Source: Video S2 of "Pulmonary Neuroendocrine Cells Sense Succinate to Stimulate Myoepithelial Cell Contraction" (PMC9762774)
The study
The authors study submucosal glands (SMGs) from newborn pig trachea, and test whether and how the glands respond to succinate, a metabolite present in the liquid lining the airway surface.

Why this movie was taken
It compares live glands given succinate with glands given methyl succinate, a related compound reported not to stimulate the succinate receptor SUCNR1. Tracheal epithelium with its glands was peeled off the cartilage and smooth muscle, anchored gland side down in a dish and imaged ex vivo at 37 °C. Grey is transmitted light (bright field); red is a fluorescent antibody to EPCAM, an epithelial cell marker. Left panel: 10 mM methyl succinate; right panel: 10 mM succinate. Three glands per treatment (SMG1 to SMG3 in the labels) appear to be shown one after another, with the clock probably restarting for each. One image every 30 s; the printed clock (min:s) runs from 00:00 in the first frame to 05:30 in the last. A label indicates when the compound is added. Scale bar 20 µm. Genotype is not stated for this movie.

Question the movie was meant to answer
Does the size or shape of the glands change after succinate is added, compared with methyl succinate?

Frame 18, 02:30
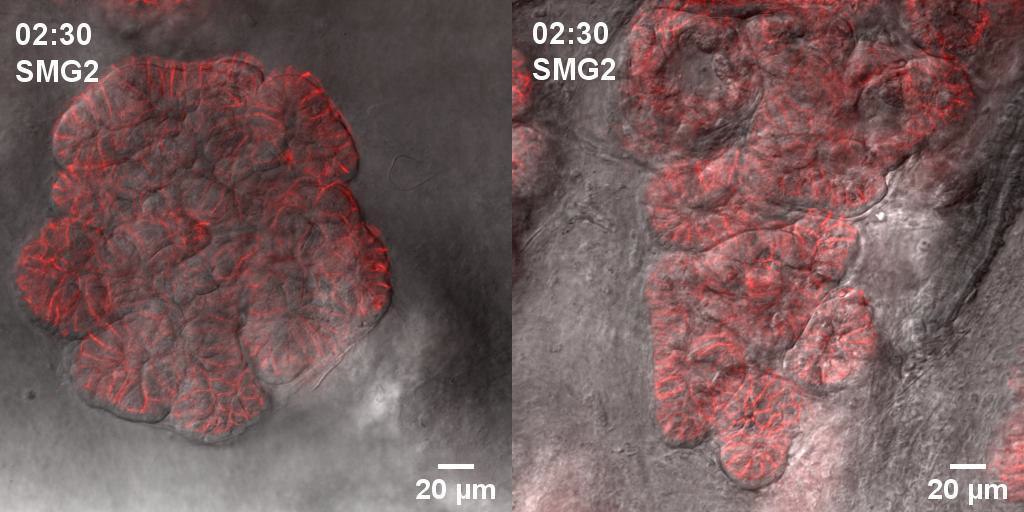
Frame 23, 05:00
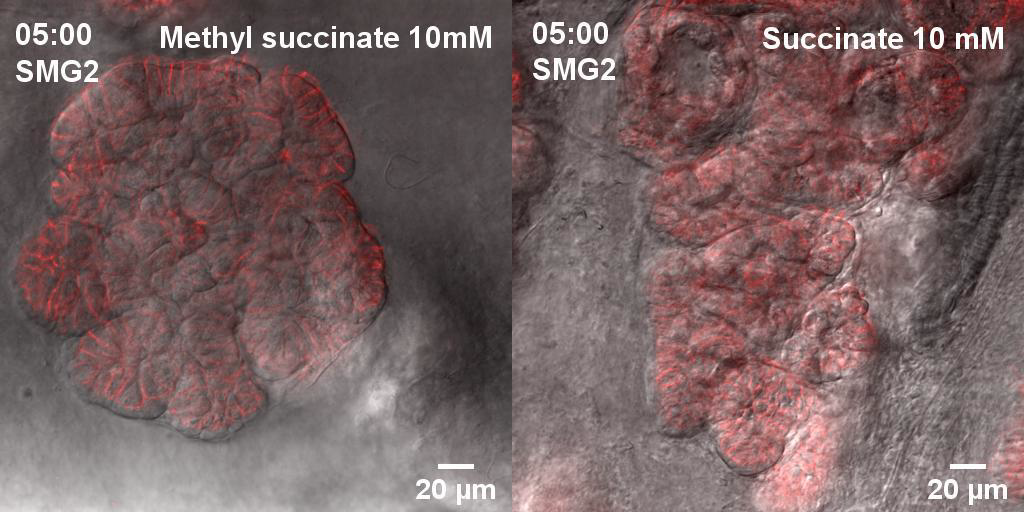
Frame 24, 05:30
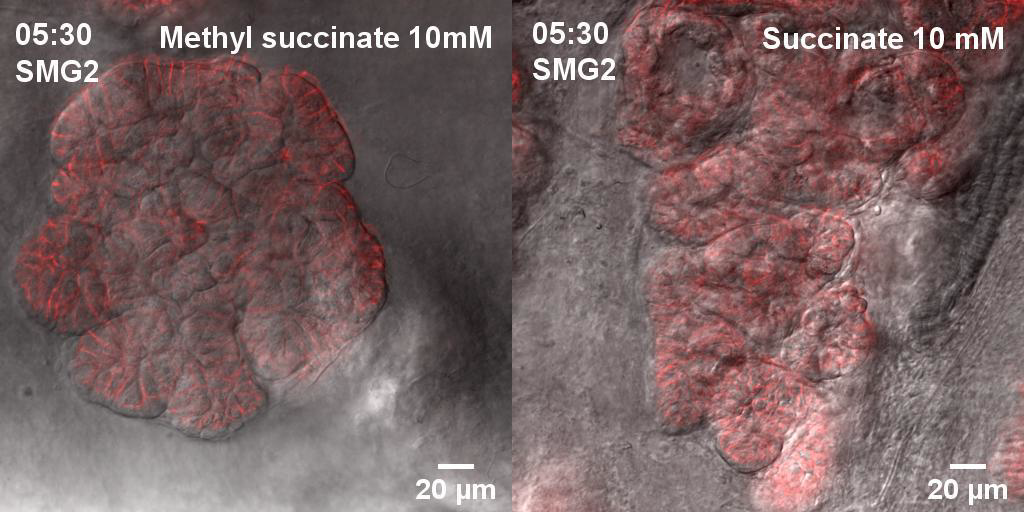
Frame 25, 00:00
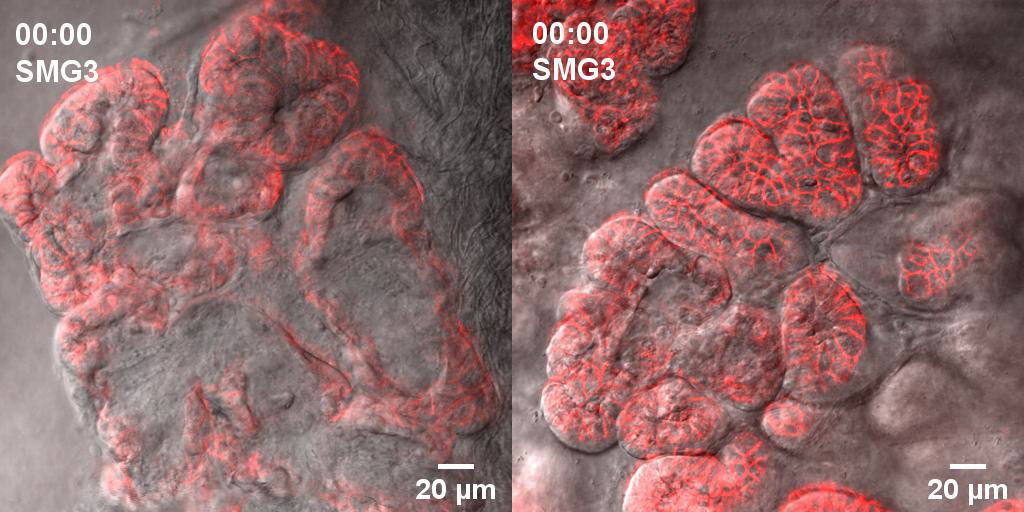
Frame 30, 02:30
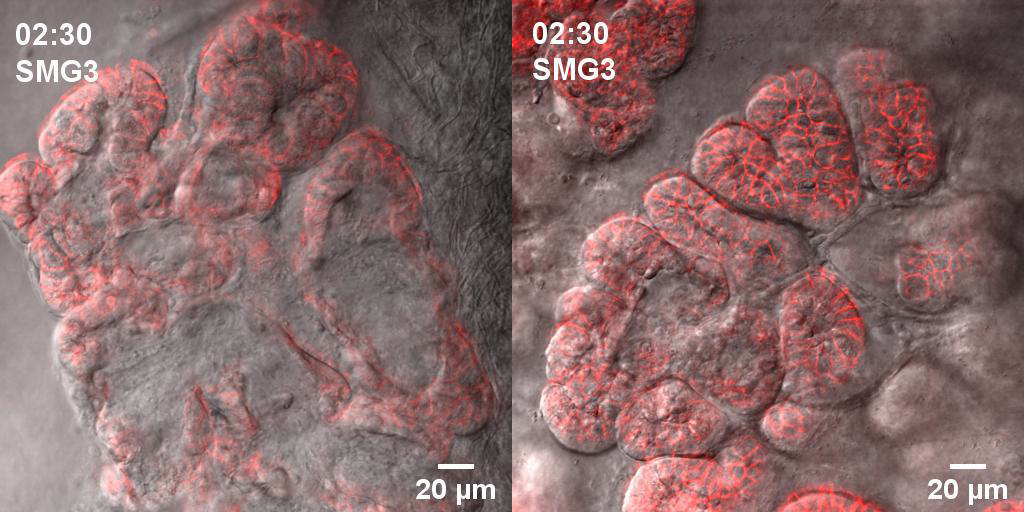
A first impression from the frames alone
The side lobule's surface buckles into rounded bulges separated by grooves, and stays that way. Seen: the margin is only slightly lobed through 03:30, creases by about 04:00, and by 04:30 to 05:30 carries several rounded bulges of about cell size while the lobule's cross-section shrinks by nearly a tenth. Neighbouring lobules stay smoother. Known: in other glands, myoepithelial processes form a basket, and epithelium can bulge between tightening processes. Inference: the grooves may mark individual contracting processes, so the pattern could map the basket without a label. Uneven cell water loss, blebbing, or a focus shift onto a deeper, lobed surface could look similar.

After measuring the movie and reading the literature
Contracting gland lobule looks lumpier as focus shifts
After succinate, one lobule of one pig airway gland shows one new rounded bulge about a cell wide, but the gland is contracting and apparently sliding through the focal plane at that moment, so the movie cannot show that contracting cells carved the grooves.

What could not be tested comes first: there is no z-stack, myoepithelial label, myosin block or washout, so neither a focal-plane effect nor squeezing between contracting processes can be proved from this movie.

Airway submucosal glands are wrapped by contractile myoepithelial cells, and the source paper argues that succinate makes them contract through ATP. The first reader saw one side lobule of the second succinate gland turn lumpy and suggested that grooves mark single contracting processes.

The change is partly there. Of two bulges I could resolve, one is new: the upper-left margin is almost straight until 03:30, bends at 04:00, and from 04:30 carries a dome about 10 um wide with a notch below it; its deviation rises 1.4-fold. The striking upper-right bulge was already a shoulder between two notches and only becomes rounder and crisper. Whole-outline roughness did not rise, and the traced area falls about 12% with several percent error. Persistence is known for one minute.

Contraction is well supported: patch displacements give field shrinkage of 4.5-6.5% in 3 of 3 succinate glands and 0.6-1.6% in 3 of 3 controls, in line with the paper's roughly 5%.

The same motion clouds the surface reading. As the bulge appears, previously blurred lobules come into focus, visibly in 2 of 3 succinate glands, and tissue beside the lobule changes about as much as its margin. A lobed gland cut at another level has another outline, as fixed z-stacks show. Against a pure focus effect, two internal landmarks match at 0.88-0.90; against persistence, a third falls to 0.60. One focus index was also positive in a control gland.

Repetition is weak. A clear dome is seen in 1 of 3 succinate glands and weaker faceting in another. No new bulge appeared in the one methyl succinate gland examined closely. Arc roughness rose in 4 of 6 succinate and 2 of 8 control arcs, with overlapping ranges and some poor traces, so treatments are not separated.

The passages read measure area and do not describe surface form; Figure 4B shows a slightly more notched SMG3 outline without comment. Figure 6E shows alpha-SMA processes around acini, which makes the basket idea plausible. Uneven myoepithelial deformation is reported in living sweat gland, and acinar shrinkage in lacrimal gland.

My reading: genuine contraction, probably viewed through a shifting focal plane (about 55%), with one real or apparent new bulge. Squeezing between processes is possible (about 20%), rounding or blebbing less so (15%). Fast z-stacks before and after succinate, then actin staining, would decide.

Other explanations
1. Epithelium squeezed out between tightening myoepithelial processes, about 20%. For: bulge size 7-10 um, timing with contraction, weaker faceting in SMG3, alpha-SMA processes around acini in Fig. 6E. Against: no label here, no groove matched to a process, only 1 lobule with a clear dome, other lobules smoother (tip lobule ratio 0.52).
2. Cell rounding, water loss or blebbing, about 15%. For: isolated round shapes with strong edges; the lobule may be partly detached. Against: acinar shrinkage ratio near 1 with succinate alone (Fig. 4H). Bleb cycles faster than 30 s would be missed.
3. Addition artefact (jolt or osmotic step), about 5%. For: jump at frame 19 (1-2 px, dimmer). Against: the change starts about a minute later, and methyl succinate at the same concentration gives at most 1.6% field shrinkage.
About 5% is left for causes not considered.

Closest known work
Nearest: PMC9762774 (source, passages opened): same movie and contraction, measured as area; the surface form is not described in what I read.
PMC10657463 (passages opened): human sweat gland live 3D imaging; contraction confined to segments with a concertina-like pattern. Same: uneven gland deformation by myoepithelial contraction. Differs: tissue, stimulus, labelled cells, no cell-sized acinar bulges in the passages read.
PMC6028591 (passages opened): mouse lacrimal acini 20% smaller in area after oxytocin. Differs: fixed tissue, size only.
PMC8626846, PMC9491489: search openings only, not opened.
Left as new: one unlabelled bulge in one lobule, of unresolved cause. Older electron microscopy on bulging between processes was not reached by the search; that is recollection, not tested.

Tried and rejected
Outline and arc roughness as a test between treatments: rejected, because the tracer misses the visible upper-right bulge, several traces are poor, and controls range 0.46-1.36. Laplacian sharpness as focus meter: nearly flat in the lobule (41-48). Red tile sharpening counts: also positive in methyl succinate SMG1, and tiles at the frame edge may reflect drift. Polar unwrapping: useful only by eye.

